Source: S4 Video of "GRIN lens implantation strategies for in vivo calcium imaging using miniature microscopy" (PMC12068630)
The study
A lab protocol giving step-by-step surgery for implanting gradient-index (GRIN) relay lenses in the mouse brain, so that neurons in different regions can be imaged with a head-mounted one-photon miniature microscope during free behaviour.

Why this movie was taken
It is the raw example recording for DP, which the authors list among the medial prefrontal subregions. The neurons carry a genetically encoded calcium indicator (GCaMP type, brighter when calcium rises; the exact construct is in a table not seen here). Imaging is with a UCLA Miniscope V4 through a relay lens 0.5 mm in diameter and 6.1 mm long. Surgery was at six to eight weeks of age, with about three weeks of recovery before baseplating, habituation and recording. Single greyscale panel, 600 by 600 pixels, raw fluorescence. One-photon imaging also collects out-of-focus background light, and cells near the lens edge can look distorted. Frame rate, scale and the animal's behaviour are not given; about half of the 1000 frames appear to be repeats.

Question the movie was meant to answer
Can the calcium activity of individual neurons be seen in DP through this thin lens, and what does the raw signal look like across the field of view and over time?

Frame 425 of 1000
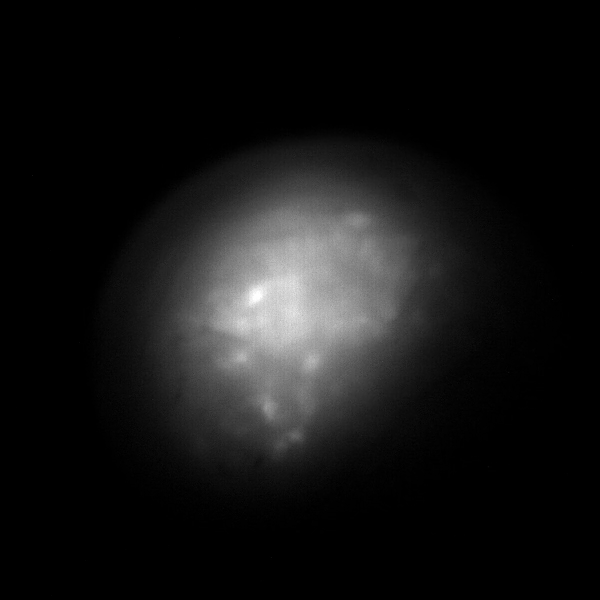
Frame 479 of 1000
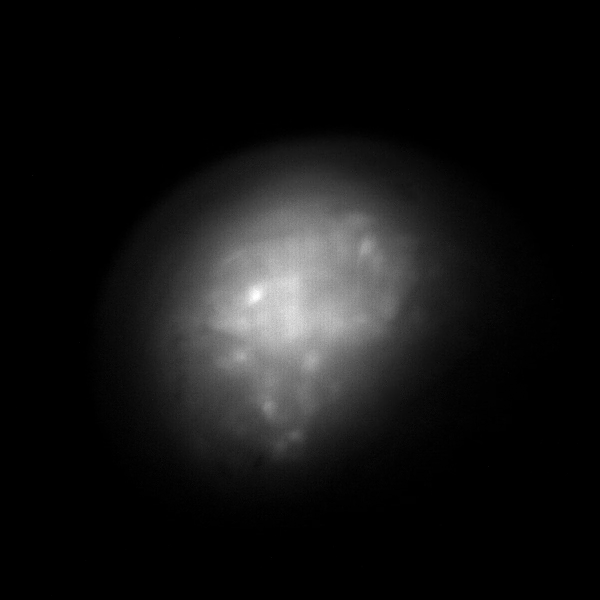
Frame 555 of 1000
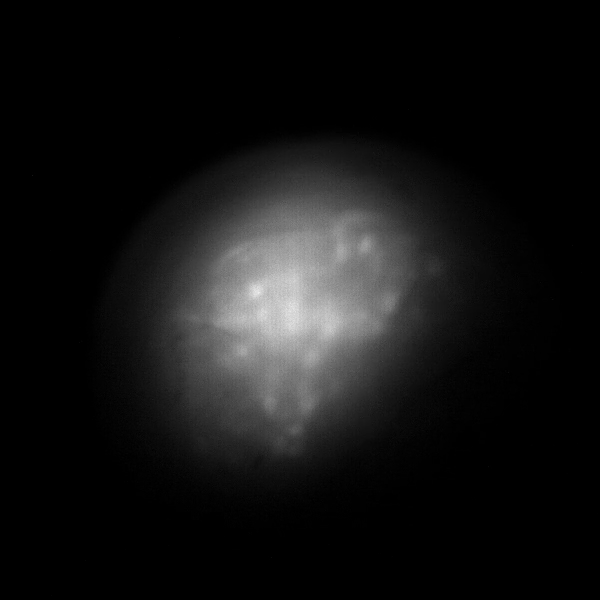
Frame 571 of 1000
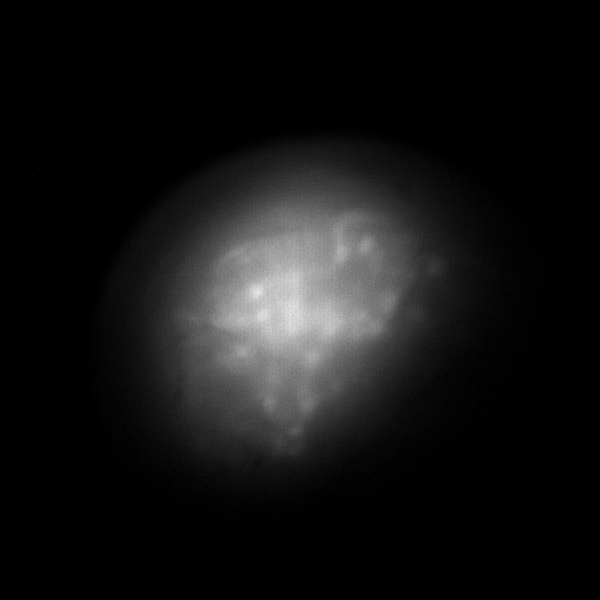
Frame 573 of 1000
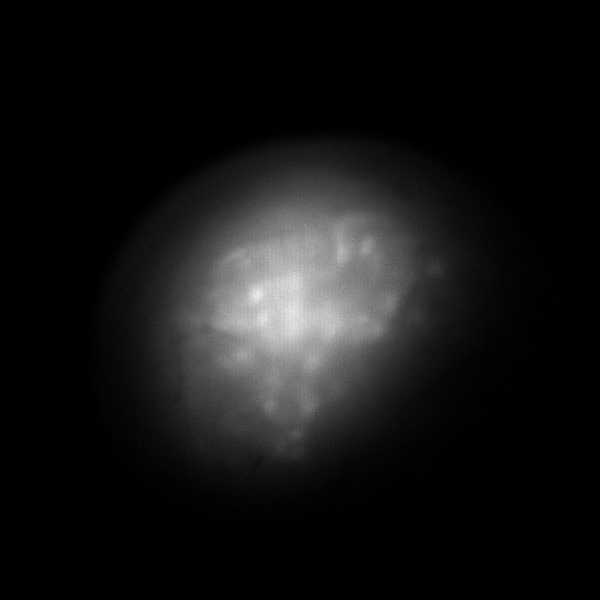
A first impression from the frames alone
The group of cells active near frames 385-428 appears to return together at frames 970-999. Seen: at frames 400-428 the dominant soma, the broad margin spot, the obliquely oriented body just outside the patch and a spot at the narrow end are all visible, and the edge cell peaks near 385. At 970-999 the same five sites are raised again, several with closely matching outlines, while most other cells from the middle of the movie are dim. The notes treat these as separate repeat transients, and the summary's average correlation test would not detect one small recurring subset. Inference: this could be reactivation of a DP co-active group by shared input or a repeated behavioural state. The match is incomplete: the formerly curved soma is bright only in the first episode, and the compact body at the oval site only in the second. Return to the same focal depth is a serious alternative, because it would also restore matching outlines.

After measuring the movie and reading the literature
Same four prefrontal cells brighten together twice
In one short raw recording from a deep part of the mouse prefrontal cortex, four of 45 measured cells that began brightening together about a third of the way through began brightening together again at the end, more than chance would give, but there are only two episodes, the second is cut off, and the cause is untested.

The cause of this event is untested: the movie has no behaviour, no depth readout and only two episodes, the second cut off by the end of the file.

The first reader saw five sites in the dorsal peduncular cortex (DP) bright near frames 385-428 and again at 970-999, and suggested a returning co-active group or a return to the same focal depth. After correcting image shifts of at most about 4 pixels, four of the five hold up. The margin, tilted, edge and narrow-end cells start rising at 287-309, peak at 383-447, fall, and start again at 839-899. The shape of the added light matches between episodes in these four (r=0.84-0.95). It does not match well in the dominant soma (0.51), whose weak return looks more like an overlapping neighbour. The brighter narrow-end cell does not return.

Is the repeat more than chance? Brightness overlap is not convincing (p=0.30 for the count; p=0.08 after search), because transients are slow. Which cells are rising is more telling. Across all distant window pairs the best match is this pair, with p=0.001-0.007 at 80-frame windows. It survives automatic cell choice, motion regression and a null that swaps active blocks among cells. Against this, windows of 30-40 frames fail under plain circular shifts, and the member count on automatic cells is not significant.

Refocusing is not the main cause. At the edge and margin cells integrated light changes about twofold at nearly fixed width, no image jump marks the first onset, and no other peripheral cell of 15 joins in both windows. But a y jump near 885 coincides with the second onset, four of the five site traces correlate modestly with y-shift, and background texture partly returns towards its earlier pattern. A partial contribution remains possible.

The group is not exclusive: the edge cell's largest event lies outside both episodes. Of four other movies, PrL shows a significant recurrence, IL is borderline, NAc is negative and vCA1 is spoiled by motion. The test misses more than half of planted groups, so negatives say little.

The paper shows a DP frame, cell map and ten traces (Fig 5J-L) with no ensemble analysis. Co-active prefrontal groups (PMC8118626) and recurring cortical ensembles (PMC8376248) are known. What is left as new is small: four DP cells, twice, in one movie. Chance remains about one in four. A longer recording with behaviour would decide.

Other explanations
(1) Chance overlap of slow transients, about 0.25. For: 14% of cells rise at any moment; brightness p=0.30 and 0.08; short windows fail under circular shifts. Against: longer windows, and the block-swap null at every window length including 30 frames.
(2) Return to the same focal depth, about 0.1. For: y-shift is similar in both episodes (-0.8, -1.0 px); a y jump near 885 coincides with the second onset; four of the five site traces correlate with y-shift at -0.26 to -0.45, though the edge cell does not (0.02); non-cell texture is more like frame 413 at 981 (r 0.88, 0.94) than at 901 (0.67, 0.89) or 601-861 (0.81-0.86, 0.87-0.93). Against: no y jump near 300; texture is as similar at 301 and 501 (0.92), when the group is off or falling; flux changes at fixed width; no other of 15 peripheral ROIs exceeds twice its mean rise in both windows; motion regression leaves r=0.55. The dark spot's contrast is highest in episode 1 (0.276-0.278) but among the lower values at 985 (0.250), so it does not show the same plane twice. A partial contribution cannot be excluded.
(3) Overlapping sources mistaken for one cell: true for the dominant site and for the tilted site's early event; unlikely for the four-cell match, footprints r 0.84-0.95.
(4) Lamp or neuropil change, about 0.02: patch mean 138.6 at 385, 135.5 at 995.

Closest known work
Nearest: PMC8118626 (opened by passages): GCaMP6f microendoscopy in mPFC of freely moving mice; correlated prefrontal groups beyond swap-shuffled data, increased by social behaviour. Same: small co-active prefrontal groups tested against surrogates. Different: behaviour scored, long epochs, mPFC not identified as DP in the passages read.
PMC8376248 (opened by passages): spontaneous ensembles in visual cortex recur, many for weeks, tested with circular shifts. Different area and method.
PMC6262979 (abstract opening only): assembly detection in calcium data is hard.
Three searches aimed at DP imaging returned no recurring DP ensemble. Left as new: only the place, DP, with four cells and two episodes.

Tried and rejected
Five-cell claim narrowed to four after the footprint test. My earlier statement that the tilted cell fires alone at 177-247 is withdrawn: that is an overlapping source. Brightness-overlap counting, not significant. Dark landmarks in the dim rim, too noisy for a focus index. Gaussian fits of the narrow-end cell, captured by its bright neighbour at 385-501. Automatic ROIs lacked a well-placed narrow-end ROI and had the edge and dominant ROIs slightly displaced; their member count was not significant. vCA1 positive set aside as motion. No seconds are given because frame rate is unknown.

